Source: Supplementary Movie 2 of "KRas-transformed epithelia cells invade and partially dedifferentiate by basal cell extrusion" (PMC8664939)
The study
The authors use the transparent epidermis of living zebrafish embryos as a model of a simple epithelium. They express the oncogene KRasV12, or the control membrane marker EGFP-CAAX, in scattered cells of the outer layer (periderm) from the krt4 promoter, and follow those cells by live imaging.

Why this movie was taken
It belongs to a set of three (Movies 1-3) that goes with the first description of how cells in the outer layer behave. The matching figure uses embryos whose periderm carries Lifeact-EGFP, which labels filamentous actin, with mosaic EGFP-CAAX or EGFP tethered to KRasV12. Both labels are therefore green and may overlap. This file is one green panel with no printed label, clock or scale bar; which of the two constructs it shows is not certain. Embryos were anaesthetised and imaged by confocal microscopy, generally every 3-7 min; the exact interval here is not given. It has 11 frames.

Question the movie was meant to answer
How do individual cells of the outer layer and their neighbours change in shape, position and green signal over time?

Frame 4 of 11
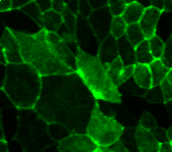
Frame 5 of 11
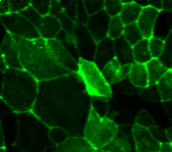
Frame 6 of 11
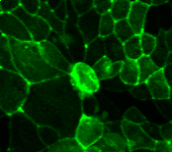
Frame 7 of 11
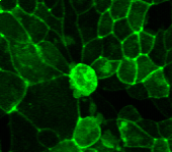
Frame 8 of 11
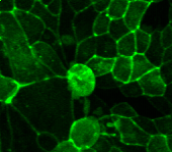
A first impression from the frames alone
A dark cell gains label within one interval, then evens out with its bright neighbour and loses their shared border. Seen: the dark cell brightens across its interior in frame 5 while other dark cells stay dark. The border then becomes streaky (frame 7) and is gone as a line by frame 8, with nearly even signal afterwards. Established: label mixing before border loss has been described for epithelial fusion around Drosophila wounds (PMC13597085, as cited in the notes). Inference: cytoplasm is shared while the tissue is under load from a contracting neighbour, without an obvious wound. If labelled protein from a mosaic cell can pass to another, scoring oncogene-expressing cells by EGFP could also be affected. Sliding of one cell over the other remains possible.

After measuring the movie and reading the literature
Dark skin cell suddenly gains a neighbour's label
In one live zebrafish skin carrying scattered cancer-gene cells, one unlabelled cell filled with green signal between two frames and the line between it and its bright neighbour then broke up, as if the two had fused, but this single event was seen without nuclei or depth views, so sliding or replacement of cells cannot be ruled out.

The decisive tests for fusion cannot be run on this movie: there are no nuclei, no z-sections of this pair, one colour and no bleaching. The one available test, whether the bright cell loses what the dark cell gains, did not balance and is inconclusive. What follows rests on one event.

The authors label the movie as an apically extruding KRasV12 cell, and its field appears in Fig. 1d. Away from that cell, a bright cell borders one that carries almost no label. The dark cell stays near the image floor for four frames (9.5 to 6.7) and then reads 28.9, 36.7, 41.1 and 51.7. Its outline and contacts are kept. Four other dark cells do not jump. A detector finds this event alone among 76 dark-patch transitions, with 0 of 147 in the control Movie 1 and 0 of 365 in Movie 3. Movies 6 and 16 gave none, but the detector was not validated at their settings.

The later part of the claim is weaker. The border is sharp in frames 5-6, streaky in frame 7 and not a clean line in frame 8, yet peaks and an oblique streak are present again in frames 10-11. The far ends become similar, while a brighter band stays between them. The cells still differ in frames 6-7.

Fusion or a cytoplasmic opening remains the best reading, at about 55%. For it: the gain comes before the border breaks up, the bright cell steps down, and the dark cell's junction with a third cell goes from 39 to 84. Against it: the bright cell was already fading, one of four control junctions also brightened, two nearby dim cells drift in brightness, and the late band equals roughly the sum of the two ends, as overlap would give. Overlap explains the late frames better than the sudden gain. Replacement by another cell is also open, because the dark cell is cut by the image edge. The cause, including tissue load or KRas, is untested, and the bright cell's genotype is unknown.

The paper shows the event in its stills without comment, as far as I read. The nearest opened paper counts non-sister fusions in the embryonic forerunner of this layer. What is left as new is one probable case in later, oncogene-mosaic skin. A two-colour mosaic with nuclear markers, z-stacks and photobleaching would decide it.

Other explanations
1. Sliding or overlap, about 22%. For: the band in frames 8-11 (mostly 76-89) is near the sum of the two ends (41+45 in frame 8); ragged bright-cell edge in frames 1-4; oblique streak in frame 11. Against: a uniform gain inside a kept outline in frame 5, border still sharp. It explains the later phase better than the first. Not tested: no z-sections of this pair.

2. Replacement, about 12%: the unlabelled cell leaves and a labelled one fills its place. For: extrusions in the field; the cell's left side is off image; one vertex misses its prediction by 8 px. Against: same contacts, short interval, no ring or debris seen.

3. Transfer without fusion or a reopened sister-cell bridge, about 6%. For: unequal levels in frames 6-7. Against: later border break-up.

4. New transgene expression, about 3%. Against: near floor for four frames, then a jump in one interval.

5. Focus, gain, projection or tracking artefact, about 2%. For: uneven intervals and drift of nearby dim cells. Against: four other dark cells do not jump.

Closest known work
Nearest, PMC8034978 (opened, passages): zebrafish enveloping layer, the embryonic forerunner of the periderm (established knowledge). It counts non-sister cell fusions in wild-type and Rab25-mutant embryos during epiboly and names cell-cell fusions and basal extrusions among mutant defects. Same: tissue lineage, fusion of non-sisters. Left as new, if real: one event in the later periderm of a KRasV12-mosaic embryo, with label entering an unlabelled cell.

PMC13597085 (opened, passages): Drosophila wound syncytia; GFP mixes into unlabelled neighbours more than 10 min before border loss, 11 of 11. Same: order of events. Differs: fly, laser wound, proven with nuclei; GFP became even across the two cells.

PMC5688123 (abstract only): transient cardiomyocyte fusion in zebrafish. Other tissue.

PMC4169241 (opened by keyword): periderm cell size; no fusion passage found.

Campinho 2013 (tension and fusion in this layer) is a memory lead; not opened or found.

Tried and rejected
Global gain or focus change: rejected, median and four other dark cells do not jump. Mis-tracking: made unlikely, with one vertex imperfect. Signal conservation: tried, does not balance and is inconclusive. Complete evening-out and clean border loss: not upheld. Junction brightening as unique to the dark cell: narrowed, 1 of 4 control junctions also rises. Repeats: none in Movies 1 and 3 with a detector that finds the main event; Movies 6 and 16 not validated. Literature searches for Ras-linked epithelial fusion, zebrafish skin fusion and preneoplastic tethers gave no matching report.

